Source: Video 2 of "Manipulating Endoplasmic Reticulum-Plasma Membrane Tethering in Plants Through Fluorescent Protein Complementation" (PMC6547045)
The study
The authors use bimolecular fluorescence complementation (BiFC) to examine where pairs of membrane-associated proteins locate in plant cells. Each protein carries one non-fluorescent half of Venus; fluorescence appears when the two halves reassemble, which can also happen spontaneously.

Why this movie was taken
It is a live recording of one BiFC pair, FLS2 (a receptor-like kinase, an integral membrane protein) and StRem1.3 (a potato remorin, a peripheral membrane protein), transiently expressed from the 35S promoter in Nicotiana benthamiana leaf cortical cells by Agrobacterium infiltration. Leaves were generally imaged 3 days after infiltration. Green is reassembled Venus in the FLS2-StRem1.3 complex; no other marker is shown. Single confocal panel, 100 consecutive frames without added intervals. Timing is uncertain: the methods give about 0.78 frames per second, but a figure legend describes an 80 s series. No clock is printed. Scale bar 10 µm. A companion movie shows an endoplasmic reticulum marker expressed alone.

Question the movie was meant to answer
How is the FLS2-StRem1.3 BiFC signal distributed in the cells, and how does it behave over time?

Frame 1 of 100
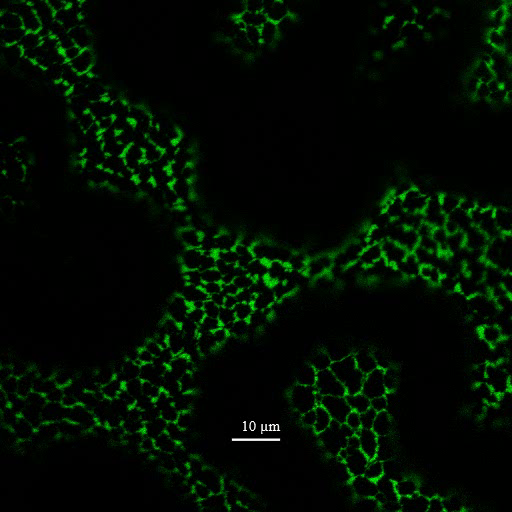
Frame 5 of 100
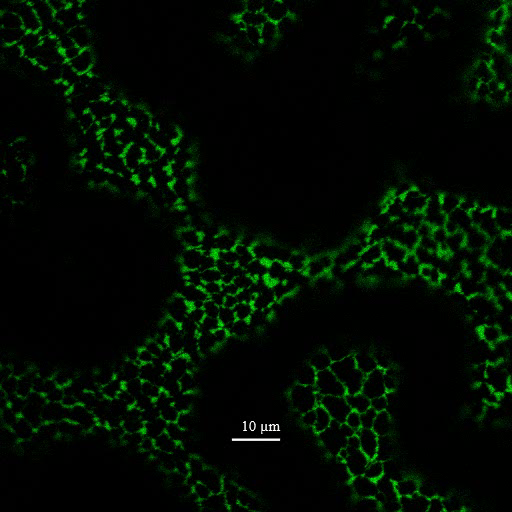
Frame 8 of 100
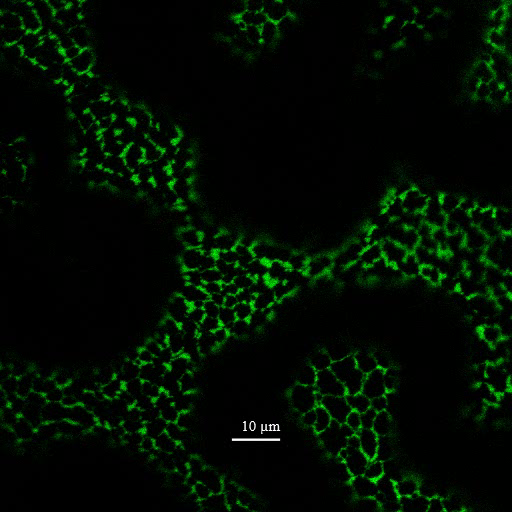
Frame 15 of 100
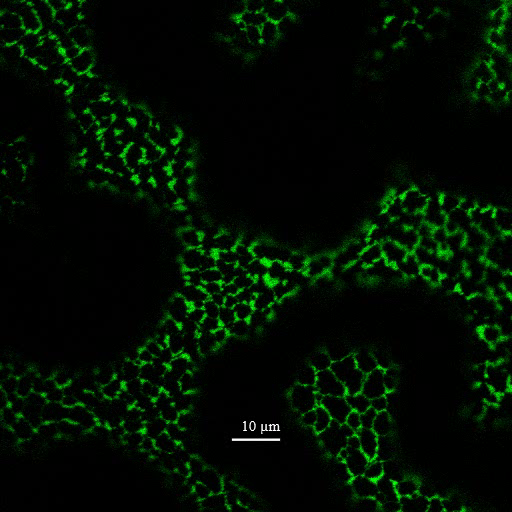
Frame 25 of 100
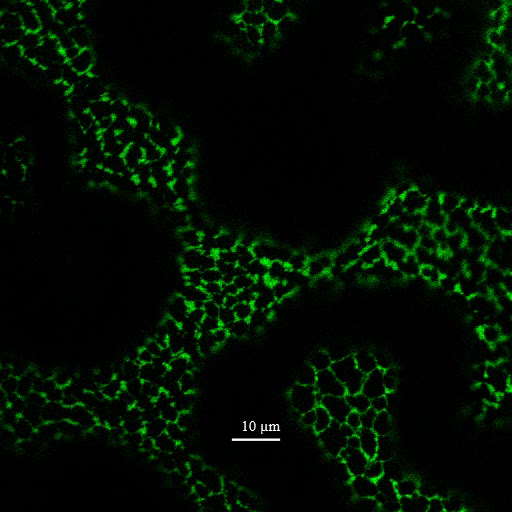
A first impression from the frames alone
A complex of two plasma membrane proteins forms an ER-like mesh, with no visible surface sheet. Seen: signal follows thin tubules with three-way junctions and stays out of the meshes at all times, even when the display brightens around frames 71 to 77. Known: FLS2 and remorin both normally reach the plasma membrane, which would give a continuous sheet face-on. Inference: the pair is caught before FLS2 is exported, or FLS2 in the ER is bridged across the gap to remorin on the plasma membrane. BiFC location would then report where the halves first met, rather than where the proteins normally work.

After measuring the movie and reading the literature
Paired surface proteins get stuck at the ER
When two proteins that each normally coat the plant cell surface are locked together by split Venus, the glow forms a nearly motionless mesh like the endoplasmic reticulum with almost nothing in most gaps, and the source paper already reports this as an artificial bridge between that network and the plasma membrane.

FLS2 and the remorin StRem1.3, imaged alone, coat the plasma membrane as even sheets (Supplementary Fig. S1). In this movie their Venus-joined complex does not. This is one field of one pair with no membrane marker, so naming the compartment rests on the paper's figures.

What is seen: the open lobe shows thin strands with three-way junctions around dark meshes. Elsewhere the signal is broken into bars, patches and partial mesh, so a clean tubular mesh is not found across the whole cortex. In the lobe 11 of 11 meshes have a core below 10% of rim brightness; over the field 71 of 98 do, and 9 of 98 are at 20% or more. A synthetic sheet at 5% of rim would have been detected; a fainter one would not, because the black floor is clipped.

The brightening at frames 70-77 is uniform over 36 of 36 tiles and noise grows with it, as for a gain or display change. It is not a longer exposure. Mesh cores rise x1.92, but so do equally dim pixels everywhere. Against me, the core/rim ratio also creeps up before the step, from 2.5% to 5.3%; I have not explained that fully.

The pattern is still: 11 of 11 tiles keep a correlation of at least 0.9 from start to end, against 5 of 38 tiles in the ER-marker movie. Free ER moves and this does not, which favours the reader's second idea, ER-resident FLS2 bridged to remorin on the plasma membrane.

The source paper says this. Abstract, Fig. 2 and Fig. 6 report overlap with the ER and SYT1, static kymographs citing this movie, and a model in which Venus reassembly traps FLS2 in the ER and makes an artificial tether. Its controls fit: FLS2 with non-binding StRem1.3* reaches the surface, 12 of 12 other integral proteins with StRem1.3 give the static pattern, and 4 of 4 peripheral proteins give a sheet. They narrow the reader's general rule: early meeting of the halves is not enough; the partner must anchor to the plasma membrane. Electron microscopy was not done, so label within the gap, and true contact sites, remain untested.

Nearest papers opened are the source itself, then PMC6662526 and PMC7461843. What remains of mine is a count of empty meshes and a warning about the gain-like step. The finding is sound but is the paper's own conclusion.

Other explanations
1) Capture in the ER before export without bridging (about 7%). For: ER-like shape. Against: FLS2 with StRem1.3* reaches the surface; SYT1n with StRem1.3* is mobile where SYT1n with StRem1.3 is not; this mesh is static.
2) 35S overload of FLS2 in the ER (about 2%). Against: FLS2-YFP gives a sheet; pattern present at 36 h. For: brighter cells have larger, merging patches (text).
3) Real FLS2-remorin plasma membrane nanodomains (about 4%). For: static, at the surface, and broken into patches away from the lobe. Against: follows ER marker and SYT1; 0 of 4 peripheral partners give it.
4) Clipping hides a substantial surface sheet (about 2%). For: 9 of 98 meshes at 20% or more, and core/rim ratio rises with time. Against: 11 of 11 lobe meshes under 10% and the synthetic 5% sheet detectable; dark meshes in published projections.

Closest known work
Nearest: PMC6547045 (opened; source), same movie and same explanation. Left as new: only the counts of mesh emptiness and the gain-step warning.
PMC6662526 (opened, passages; same authors): BiFC or direct fusions tether MVBs/tonoplast to the plasma membrane; different organelle, larger patches; refers back to ER-PM trapping.
PMC7461843 (opened, passages): split-GFP contact-site reporters in plants; describes the Tao et al. tethering as artificial and due to irreversible assembly; differs in being a purpose-built reporter giving puncta.
PMC5383397 (opened, passages): FLS2 or BRI1 with BSK1/BIK1 BiFC forms clusters read as plasma membrane organisation; Tao et al. ask for it to be revisited; no ER mesh in the passages read.
PMC5100027 (abstract only): SYT1 stabilises cortical ER, a natural tether.
Jarsch 2014 and Demir 2013: known only through the source paper's discussion.

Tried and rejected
Two mesh segmentations found only 1-2 closed meshes and were replaced by watershed on the time average. Complex leaking onto the surface over time: considered because core/rim rises 2.5% to 7.7%; the part at the step is rejected, since all dim pixels about double; the earlier part (2.5 to 5.3%) is unexplained, though bleaching rims over a non-bleaching floor would do it (not tested). The step as biology or refocus: rejected, uniform in 36 of 36 tiles, noise variance/mean x1.6, sharpness nearly constant. ER movie as a baseline for mesh emptiness: failed, moving tubules and haze fill time-averaged meshes (29%), so not comparable. Unsmoothed frame correlation falls to 0.907, mostly noise by inference, since it is 0.974 after smoothing.

